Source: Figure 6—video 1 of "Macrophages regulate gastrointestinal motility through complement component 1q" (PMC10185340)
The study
The authors ask whether complement component 1q (C1q), a protein made by gut macrophages in mice, has a role in immune defence of the intestine or in the enteric nervous system and gut movement. They compare C1qa-fl/fl mice with littermates in which C1qa is deleted in macrophages with LysM-Cre.

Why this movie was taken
It is the control recording (C1qa-fl/fl, no Cre, C1q intact) of a colon removed from an adult male mouse, so that movement is seen without nerve input from outside the gut. The colon was flushed, pinned in an organ bath of oxygenated medium at 37 °C and left 20 min before filming. Single panel, greyscale camera view with no fluorescent marker: the colon is the pale tube on a dark background. The frames do not label which end is oral. Original recordings were one image every 500 ms for 45 min (5400 frames); this file has fewer distinct images, so its real time span and playback speed are not known. The scale bar has no stated length.

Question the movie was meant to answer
What movements, if any, does the isolated control colon make, where along its length, and with what timing, direction and speed?

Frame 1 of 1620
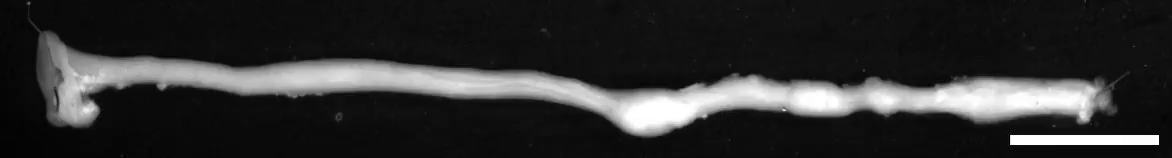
This is a whole mouse colon cut off from brain and spinal cord, so any movement must come from its own wall. Circular muscle narrows the tube and longitudinal muscle shortens it. Between the two layers lies the myenteric plexus, whose neurons normally excite muscle on the oral side of a distension and inhibit it on the anal side, while interstitial cells of Cajal set slow pacemaker rhythms. In other isolated mouse colons, these circuits produce migrating motor complexes, contractions that sweep along the gut every few minutes. Here macrophages still make C1q, so this recording sets the normal pattern against which the knockout can be judged.

The wall already differs in calibre along its length. One half is a fairly even, slender tube; the other alternates narrow necks with wider segments, the most prominent a rounded bulge near mid-colon. The necks are probably contracted circular muscle, and the bulge a relaxed segment holding residual fluid or contents, since flushing may be incomplete. The flared tissue at the slender half's end may be a caecal remnant, which would make that end oral, but this is a guess. One frame cannot show whether these constrictions are travelling, standing or fixed.

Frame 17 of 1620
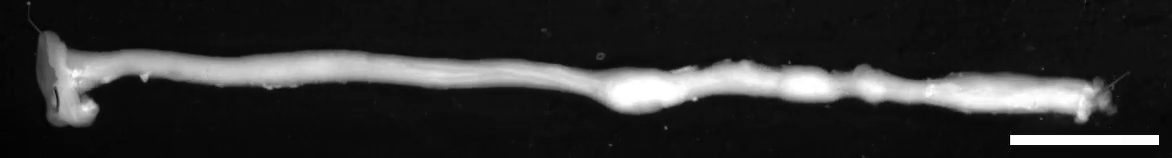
The colon is active, but over this interval its wall mainly shuttles back and forth along its length instead of propelling anything. The mid-colon bulge moves toward the flared end, then back past its starting place, then toward the flared end again. The narrower swellings beyond it move mostly the same way, and the fat tags beside the bulge travel with it, so this is wall being pulled, not contents moving through the lumen. Longitudinal muscle shortening in one region while another lengthens would explain this. By the end, the fat tag nearest the flared end has been drawn toward that end and the wall there begins to bow, so this last shortening is local and may be the start of something more organized.

The necks and bulges stay with the same stretches of wall and change little in calibre, which favours standing tone, or retained contents, over a travelling ring contraction. Nothing has travelled along the colon yet. The repeated reversals probably reflect muscle rhythms paced by interstitial cells of Cajal, although enteric neurons could also contribute.

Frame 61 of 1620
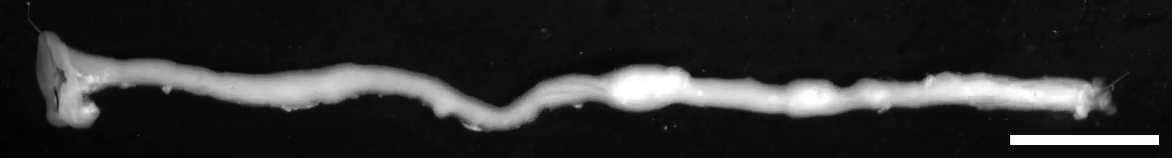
The colon now produces its first organized event, a disturbance that starts near the flared end and travels toward mid-colon. The wall next to that end shortens first, drawing its fat tags toward the pin, then lengthens so that they move away again. Meanwhile the slender half buckles, with a bend first near the flared end and the deepest bend later just before the bulge. There the tube becomes visibly slimmer than when straight, by up to about a fifth.

I think a contraction of circular muscle is advancing in this way. The slack that lets the tube fold does not come from the slender half growing longer: it stays about 4% shorter along its curve than before, while the far half is stretched about 8% longer. Longitudinal muscle of the slender half probably pulls the far half out first, and once the slender half buckles, the far half's continued length keeps it folded. It could be an early migrating motor complex, but a single pass does not prove that, and buckling alone could also shift passively. If the flared end is caecal, the direction is oral to anal.

The bulge is drawn toward the flared end and stays displaced there, shuttling by small amounts but not yet pushed away. It persists: nothing has been emptied.

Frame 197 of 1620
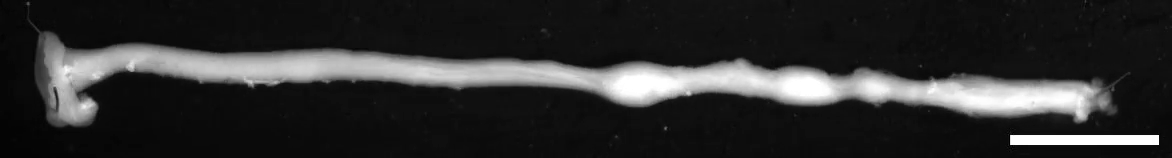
The contraction travelling from the flared end now reaches the mid-colon bulge, and the colon fails to carry it onward. The slim zone moves from the middle of the slender half to the wall against the bulge while the stretch behind it regains its girth, so a narrowing really does travel. The bend stays deep as the bulge starts to be pushed away from the flared end and flattens only afterwards. During the push the slender half lengthens along its curve by roughly a tenth and the far half shortens by a similar fraction. Circular muscle squeezing the slender wall longer therefore explains the push better than recoil of the unfolding bend alone. At the peak, the adjoining wall forms a slim neck ending abruptly at a shortened, wider, blunt-faced bulge.

The slender half then straightens, and the neck widens into a taper with lengthwise streaks, probably folds in relaxing wall. The bulge lengthens but drifts back only slightly; it returns toward the flared end only at the very end of the interval, when it is pulled abruptly.

A fat tag leaves the bulge's far shoulder, while a similar one appears on the segment beyond. Either the tube twisted or wall slid over retained contents, which weakens my claim that the bulge stays with one stretch of wall.

That last pull comes with tags near the flared end moving toward it again, as they did before the last event. Another cycle may be starting.

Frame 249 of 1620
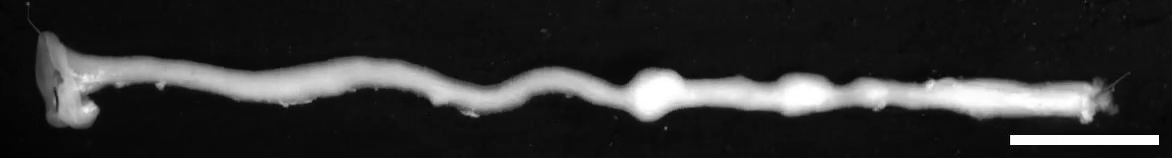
The colon repeats the same event: a second contraction arises near the flared end and travels to the mid-colon bulge. That recurrence, with the same origin and direction, is hard to explain by chance buckling and strengthens the case for a migrating motor complex. The wall by the flared end shortens and folds first. The bend then deepens mid-way along the slender half while the wall behind it straightens and widens. The slim zone finally reaches the bulge.

The wall just before the bulge keeps its lengthwise folds until late, then narrows into a tight neck as the bulge rounds up and shifts away. The relieved bend may add some push, but this narrowing suggests active circular muscle. The next swelling stays near its place, so nothing is evidently expelled yet.

A fat tag reappears on the bulge's far shoulder and another shifts from one side of the tube to the other, so twisting now better explains the earlier tag change than wall sliding over contents.

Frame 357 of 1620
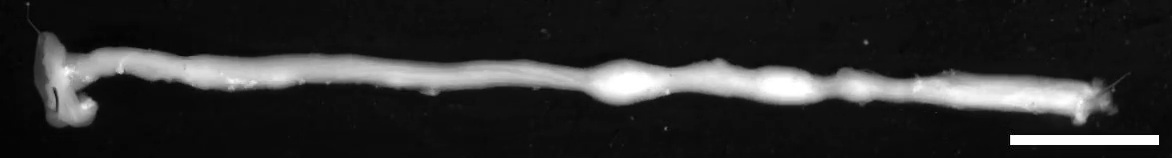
The second contraction again ends at the mid-colon bulge, and the colon rests before a third event appears to start. As the bend unfolds, the bulge is pushed away from the flared end. Its blunt face then lengthens into a taper over folded wall, probably because circular muscle there relaxes and lets retained contents spread back. All the swellings persist, so nothing is evidently expelled.

During most of the interval the slender half barely changes, while the bulge and swellings beyond it shift together by small amounts, fitting the earlier background shuttling. Late and abruptly, the bulge is drawn well toward the flared end. The slender half is now straighter yet shorter, so its longitudinal muscle has probably contracted, and the far half is stretched straighter and slimmer.

Fat tags that rolled into view along the far half turn away again, supporting reversible twisting. Onsets now recur at roughly similar spacing, as expected of migrating motor complexes, but this third one has yet to travel.

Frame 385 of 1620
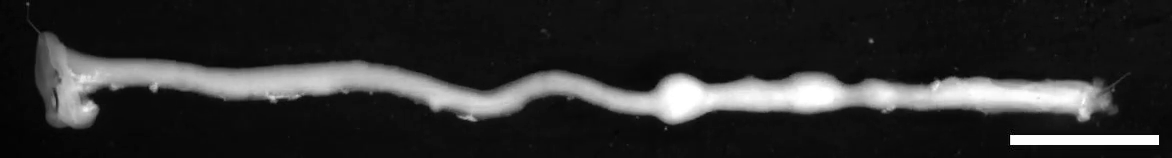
The third event now travels, making it the third contraction to pass from the flared end to the mid-colon bulge, which strengthens the migrating motor complex reading. The colon first pushes the bulge away from the flared end while the wall near that end folds. A deep, slim bend then forms further along, and the wall behind it straightens and widens. Finally the neck beside the bulge becomes narrow and smooth, losing its lengthwise folds.

As the bend deepens, the bulge moves back toward the flared end. A slack, buckled tube cannot pull it, so the lengthening far half probably pushes it there, adding to the slack. The far half then shortens and its swellings round up, perhaps because its longitudinal muscle contracts, while the bulge jumps away. The neck stays tight with part of the bend remaining, favouring active circular muscle over recoil alone.

The bulge persists, so emptying has again not occurred. A fat tag rolls out beside it and back, again fitting twisting.

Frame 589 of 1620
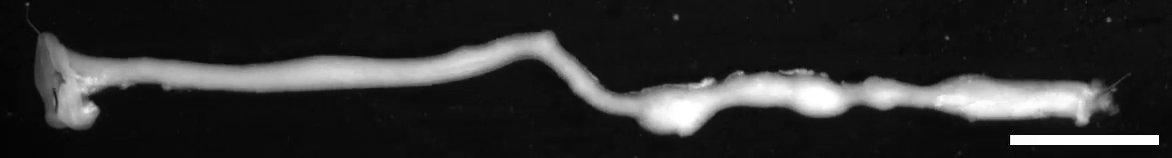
The colon finishes its third contraction, rests briefly and launches a fourth from the same end, so this is a recurring motor programme. First the tight neck relaxes: the bend straightens, lengthwise folds return to the wall before the bulge, and the blunt bulge lengthens. The bulge is then drawn toward the flared end as the wall near that end buckles. The crest of the bend advances to a sharp kink close to the bulge, leaving straighter, wider wall behind it. The last stretch becomes slim and smooth, probably as its circular muscle contracts.

This event crosses the slender half far more slowly than the third, taking several times as many frames. The bulge drifts away from the flared end while the bend deepens. The slender half lengthens by about a tenth along its curve as the far half shortens, so it probably pushes the bulge, unlike the third event, when the far half supplied slack. A strip of fat, probably along the mesenteric attachment, rolls into view beside the bulge, strong support for twisting.

Onsets have come progressively closer together, so the spacing is not even. That still fits migrating motor complexes driven by enteric neurons, though nerve dependence is untested here. The far swellings persist, so propagation beyond the bulge is still not evident.

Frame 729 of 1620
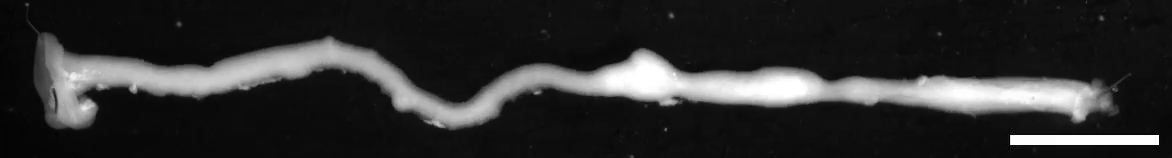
The colon ends its fourth contraction at the bulge again, rests, then starts a fifth cycle. The bend unfolds as the bulge is pushed away from the flared end and rounds up against a blunt neck. The neck then widens, lengthwise folds return, and the bulge lengthens and drifts partway back, as expected if circular muscle relaxes. During the long rest that follows, the slender half barely changes while the far half makes only small shifts and rolls.

The fifth onset is abrupt. Fat tags near the flared end draw toward it, the slender half folds into opposing bends, and the bulge moves well toward the flared end. The far half becomes straighter and slimmer, and its small bead nearly flattens. Lengthening there probably supplies slack, although an earlier longitudinal pull from the slender half could also have stretched it.

The bulge's knob and the fat strip swap sides, so the tube has twisted substantially, perhaps by about half a turn. The main bulge persists, with no evident expulsion.

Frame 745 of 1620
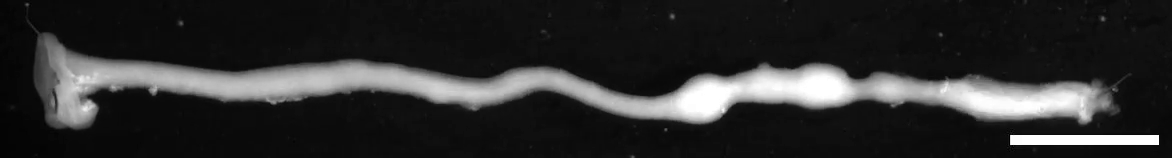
The fifth cycle now travels: the slender half lengthens and thrusts the mid-colon bulge away from the flared end. The fat tags along the slender half shift the same way, so its wall is extending as well as unfolding. Behind the bends the wall is straighter and wider, whereas the stretch nearest the bulge is slim and smooth. This is the expected pattern if circular muscle there contracts after the wall near the flared end has relaxed, although the flattening bends must add push.

The bulge jumps quickly, slips back briefly, then advances again. That stepwise motion suggests fluctuating muscle force rather than simple recoil. As it moves, its lopsided knob gives way to a rounder profile and the fat at its far shoulder turns out of view, so rotation probably explains part of the shape change.

The far half shortens, its bead and second swelling rounding up again. It may be passively compressed or contracting longitudinally. No constriction visibly travels past the bulge, and nothing is evidently expelled.

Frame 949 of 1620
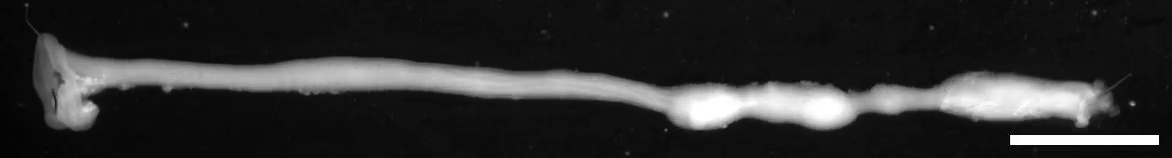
The colon completes its fifth cycle, rests and runs a sixth from the same end. First the slender half straightens and lengthwise folds return. The bulge lengthens slightly and keeps its place, as expected if circular muscle relaxes without a fresh pull.

In the sixth cycle, fat tags near the flared end draw toward it and crowd together as the shortened wall kinks sharply. The far half is slimmer, with its bead and second swelling flattened, as the bulge shifts well toward the flared end. The bend then moves toward the bulge, leaving straighter wall behind, and the bulge is pushed away with its bead and second swelling rounding up.

Now the contraction also seems to act on the bulge itself: its near part loses roughly a sixth of its girth, tapers over several frames, then partly refills. Circular muscle has probably begun to squeeze there, though no distinct ball forms farther along and rolling of the lopsided bulge could exaggerate the taper.

This onset follows the fifth after less than half the wait that preceded the fifth, so the cycles are clearly irregular. Complexes may be triggered variably, perhaps by changing distension and neural excitability, rather than by a strict clock.

Afterward the folds return, but the bulge barely drifts back. The segment by the far pin looks broader and rounder, from relaxation, filling or twisting; the swellings remain, so emptying is not evident.

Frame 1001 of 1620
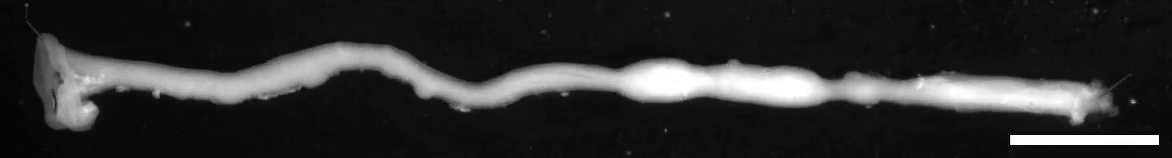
The colon rests after its sixth cycle, then launches a seventh from the same end. During the rest, the bulge and the swellings beyond it make only small shuttling movements and rolls. Fat tags near the flared end then draw toward it and the wall there buckles, while the bulge, with the tag on its flank, is pulled the same way. The slender half folds too little at first to offset the bulge's shift, so its longitudinal muscle has probably shortened.

The tags then move away again and the bends deepen farther along. The bulge springs away from the flared end twice and is drawn back each time, so the early pull is intermittent rather than held. Each time it returns to nearly the same place the bends are deeper, so the slender half is regaining length, although it is still shorter than at rest. That is expected if circular muscle contracts there and longitudinal muscle relaxes; the wall is slimmest at the leading bend and wider behind it.

The far-pin segment lengthens and slims as the bulge is drawn away, so its earlier broad shape was at least partly a reversible change of length, not simply filling. The contraction has not reached the bulge, and nothing has evidently been expelled.

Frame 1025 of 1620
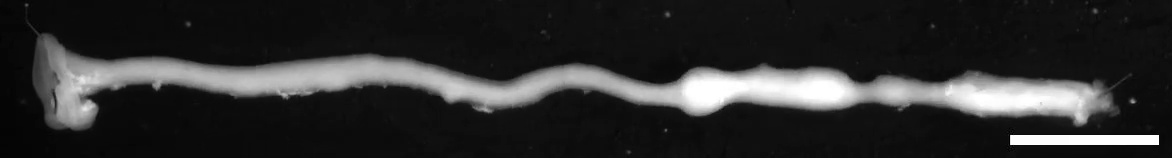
The seventh contraction now reaches the mid-colon bulge, and the colon shows its clearest sign yet of circular muscle acting there. First the wall near the flared end lengthens, carrying its fat tags away from that end, and the slack gathers in one deep bend. The bend then flattens abruptly as the bulge begins to move away, so unfolding probably supplies part of the push.

The bulge then slips back briefly with the fat on its flank, yet its near face keeps steepening and the adjoining neck lengthens. Push alone should not narrow the wall during backward movement, so circular muscle is probably closing there and squeezing retained contents forward within the lumen. This supports local movement of contents, alongside the shuttling of the wall itself.

A final advance leaves the bulge shorter and rounder. Its lopsided knob turns out of view, probably through twisting, and the far-pin segment shortens and broadens again. The swellings remain separate, so the contraction has not visibly passed the bulge.

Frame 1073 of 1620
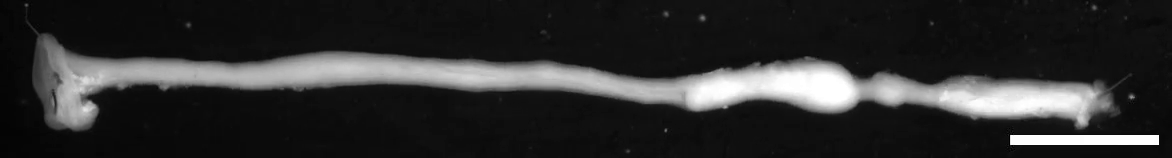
The seventh contraction now enters the bulge, and the colon moves retained contents along within it. The blunt near shoulder narrows to a slim sleeve while its boundary with the slender half stays almost in place. Two separate swellings then form deeper in, draw together and merge into one large rounded bulge against the next neck. The near part has lost about a fifth of its girth as the far part gained a similar fraction, so circular muscle is probably squeezing fluid or soft contents from one to the other. Twisting may alter the profile but does not readily explain the merging.

This goes well beyond the modest taper of the sixth cycle: the contraction advances through much of the segment. It still halts before the next neck, since the bead and far-pin segment hardly change, and nothing is evidently expelled.

Behind it, the slender half bends back and forth, then straightens as lengthwise folds return, probably as circular muscle relaxes. The near sleeve stays narrow for most of this time, which favours sustained contraction there over a momentary push.

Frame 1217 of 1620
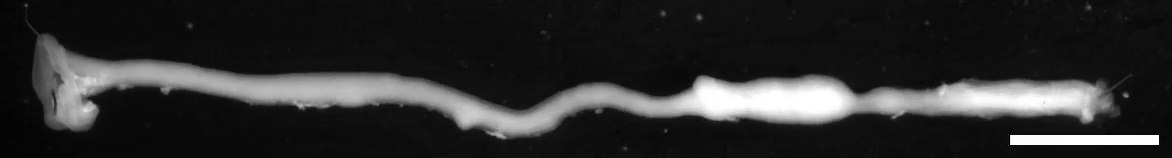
The colon rests after the seventh contraction, then launches an eighth from the same end. During the rest the bulge's girth evens out somewhat: the far swelling slims and the constricted near part becomes less distinct. Circular muscle there has probably relaxed and let contents spread back, so the narrow sleeve I read as sustained contraction was short-lived.

At onset, fat along the slender half is drawn toward the flared end, the wall there buckles, and the bulge is pulled the same way, stretching the bead flatter. This fits longitudinal shortening. The fat then moves back as the bend advances and deepens, leaving wider, straighter wall behind and slim, smooth wall against the bulge. Late on, the bulge is pushed away and its near face turns blunt as it shortens.

This time the bead remains slender despite the push. Local circular tone could hold it narrow, but fat rolling to the opposite side shows twisting that may change its outline. Expulsion is still not evident.

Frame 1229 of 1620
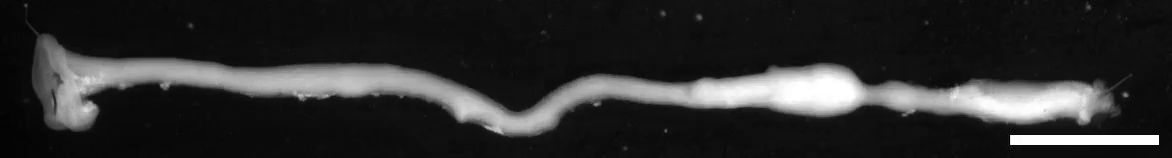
The eighth contraction enters the bulge, and the colon again moves contents within it, repeating what the seventh did. The near shoulder, including its knob, narrows while the far part rounds up. When the bulge slips toward the flared end, the far part slims briefly, probably because it is stretched, yet the near part does not refill. It goes on narrowing into a dimmer, longer sleeve, and the far swelling returns. The bulge's near boundary ends not far from where it began, so circular muscle is probably squeezing contents forward in a sustained way while the pull on the whole wall fluctuates. Twisting could exaggerate the change in profile.

During the setback the bends in the slender half become shallower. Then one deepens sharply while the wall beside the bulge straightens, so this half is still generating or receiving slack as the squeeze continues.

The far-pin segment flexes from side to side as the tube is pushed toward it and shortens, and the bead shifts the same way and rounds slightly. That could be compression or some contents entering, but no constriction visibly passes the next neck.

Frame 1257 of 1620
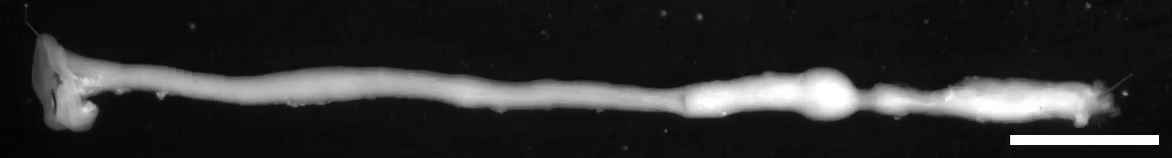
The colon finishes the eighth contraction by packing the bulge's contents against the next neck, then relaxes behind it. The far swelling first becomes a shorter, rounder ball as the sleeve behind it lengthens, so circular muscle has probably closed farther along the segment. Later the ball shrinks slightly and the sleeve fills out, which suggests some contents spread back as the squeeze weakens, although twisting could alter both outlines.

The slender half's deep bend fades, a shallow one appears briefly beside the bulge, and the tube then straightens. The bulge's near boundary ends almost where it began, so the slack was largely taken up by shortening of the slender wall rather than by pushing the bulge. Returning lengthwise folds fit circular muscle relaxing there.

The bead becomes more distinct as the wall beyond it slims. That could be circular tone, stretch or rotation, but the bead hardly advances and nothing is evidently expelled.

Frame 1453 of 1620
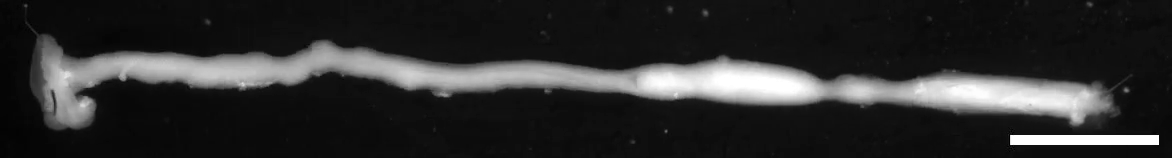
The colon completes a ninth cycle and begins a tenth, and the ninth is the third in a row to pack contents into a ball. First the eighth ends: the sleeve refills while a narrow ring lingers at the ball's near edge. The ring then moves on to the next neck as the ball in front of it shrinks away, and the bulge evens out. Contents therefore probably spread back as circular muscle relaxes behind, while the last of the constriction travels to the neck. The bead does not grow, so passage through the neck is not evident.

The slender half then folds deeply, the bulge is drawn toward the flared end and the bead flattens. The near part of the bulge next narrows to a sleeve while a large ball forms against the same next neck, and it ends with the same advancing ring. By the following rest the ball has gone again. These repeated strokes therefore mix contents back and forth, probably because that neck resists flow and the squeeze is not held.

The tenth onset shows fat along the slender half and the bulge shifting together toward the flared end, with the wall there crowded and buckled, as longitudinal shortening would produce. It follows a shorter quiet phase than the ninth did, so the intervals remain variable. Nothing is evidently expelled.

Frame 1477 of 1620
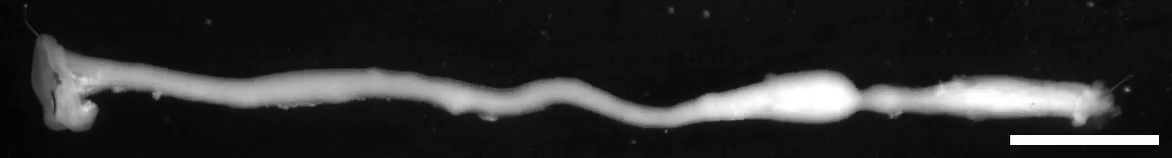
The colon carries its tenth contraction to the mid-colon bulge and into it, the fourth cycle in a row to press contents strongly toward the far part. First, the wall near the flared end lengthens and thrusts the bulge quickly away. The wall before the bulge still has lengthwise folds, so its circular muscle has probably not closed yet, and this first push is mechanical, transmitted from farther back.

The bulge then slips back as a deep bend forms and the bead flattens. Lengthening of the far half probably supplies part of that slack, as in the third cycle. After a slower phase with little displacement, the folds disappear, the bend shallows and a new one forms against the bulge. The near part of the bulge tapers while the far part rounds up against the next neck, as expected if circular muscle squeezes contents forward. The bulge is pushed away again too, and its knob and fat roll, so twisting changes some of the outline.

The bead rounds up as the far half shortens, but nothing visibly passes the neck.

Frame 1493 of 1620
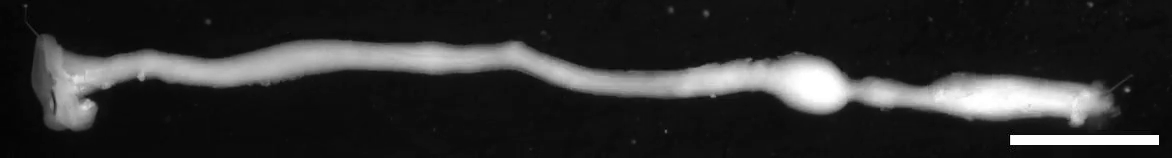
The colon carries its tenth contraction deep into the bulge, packing the contents against the next neck as earlier cycles did. Before that, the fat tags near the flared end, the slender half and the bulge jump together toward that end and quickly return, stretching and releasing the far half. The bends hardly change, so this is probably a brief longitudinal shortening near the flared end.

The ball then becomes shorter and rounder. Its near edge moves away from a fat speck on the sleeve, and the knob that sat on its shoulder ends up on the narrowed wall behind it. The constriction has therefore advanced relative to wall landmarks, better evidence for circular muscle squeezing contents than outline alone, although rotation may still contribute.

Behind it, the slender half's bend deepens and then shallows as lengthwise folds return, as expected if circular muscle relaxes there while the sleeve remains contracted. The bead stays slim, so passage beyond the neck is still not evident.

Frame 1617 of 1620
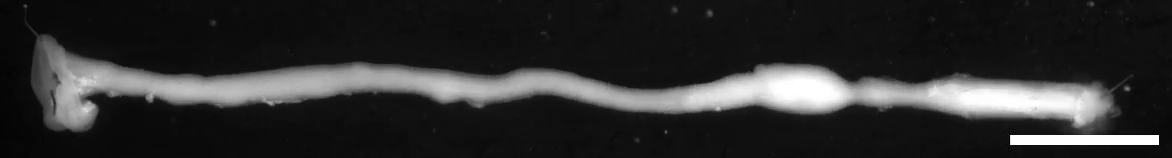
The colon relaxes after its tenth contraction, rests briefly and launches an eleventh, which is entering the bulge as the recording ends. First the bend straightens and the sleeve refills while a narrow ring moves from the ball's near edge to the next neck and the ball shrinks away, as after the eighth and ninth. This leaves a long, even bulge, as expected if contents spread back when circular muscle relaxes behind the ring. Then the wall near the flared end buckles, and its fat tags and the bulge are drawn toward that end, flattening the bead; this fits longitudinal shortening. The bends next shift toward the bulge, with straighter, wider wall behind them. Finally the bulge is pushed away as its near part tapers and its far part rounds up, probably another circular squeeze. A lump and fat rolling into view on the slender half suggest twisting.

Eleven starts from one end support a recurring migrating motor complex. If this file spans all 45 min evenly, they average 4.3 min apart, ranging from about 3 to nearly 7. No constriction visibly passed the next neck and nothing was evidently expelled; nerve dependence remains untested.

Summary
The isolated colon runs a recurring motor programme in its own wall. After brief shuttling it starts eleven cycles, with onsets near frames 16, 196, 355, 471, 712, 829, 978, 1140, 1332, 1450 and 1575. In each, the wall near the flared end shortens and buckles, probably through longitudinal muscle, and the bulge is pulled that way. A slim, bending zone then moves toward mid-colon, the slender half lengthens and the bulge is pushed away as the far half shortens. Circular muscle probably narrows that zone, and returning lengthwise folds suggest relaxation behind it.

The first five contractions end at the bulge. The sixth modestly narrows its near part (frames 868–907). From the seventh to the tenth, contents are pressed against the neck before the bead, then spread back; after the eighth to tenth a last ring moves up to that neck (frames 1261–1270, 1402–1414, 1516–1525). The eleventh is entering the bulge at frame 1617.

Across resting periods the bulge's near boundary shifts steadily away from the flared end. The slender half becomes about 15% longer and the stretch from bulge to neck about a third shorter, while fat tags on the slender half move much less. Bulge and second swelling become one segment. Contents have probably advanced relative to the wall, but none are evidently expelled.

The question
The movie answers this partly. The control colon makes recurring, migrating-motor-complex-like contractions without outside nerve input. All start near the flared end and travel toward mid-colon; this is oral to anal only if that end is caecal. None visibly crosses the neck before the bead.

If the file evenly spans 45 minutes, onsets average 4.3 minutes apart but range from about 3 to nearly 7. From onset to the main push on the bulge takes roughly 35 seconds in the fastest cycles and over three minutes in the fourth, so travel time is not constant. In other work, empty isolated mouse colons also made infrequent complexes (0.18 per minute) that covered about half the colon, and hexamethonium abolished them (PMC4021129). Stopping part-way is therefore not abnormal for a flushed colon. Absolute speed cannot be given without the scale length. Nerve dependence is untested here, and one control cannot show what C1q does.

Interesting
1. Contractions reach farther late in the recording, modestly from the sixth cycle and strongly from the seventh (frames 1025–1073), but none visibly crosses the neck before the bead. Shifting contents may recruit the next segment by stretch, while tone at that neck resists flow. The change in reach is fairly certain, the cause is not. Test: place a pellet at set positions, measure pressure on both sides of the neck, and relax it locally.

2. Shortening near the flared end precedes the travelling slim zone in every cycle (clear at frames 978–1025 and 1450–1477). The plexus may drive longitudinal and circular muscle in sequence, though passive pull contributes and shifted wide wall can mimic part of the girth change. Confidence is moderate. Test: track wall markers while imaging calcium in both layers and myenteric neurons, with and without tetrodotoxin.

3. Fat tags roll and swap sides, so the tube twists reversibly (frames 249, 589–729). This could reflect uneven contraction around the wall or torsion from buckling between pins. Twisting is likely, active control a guess. Test: film from two sides and leave one end free to rotate.

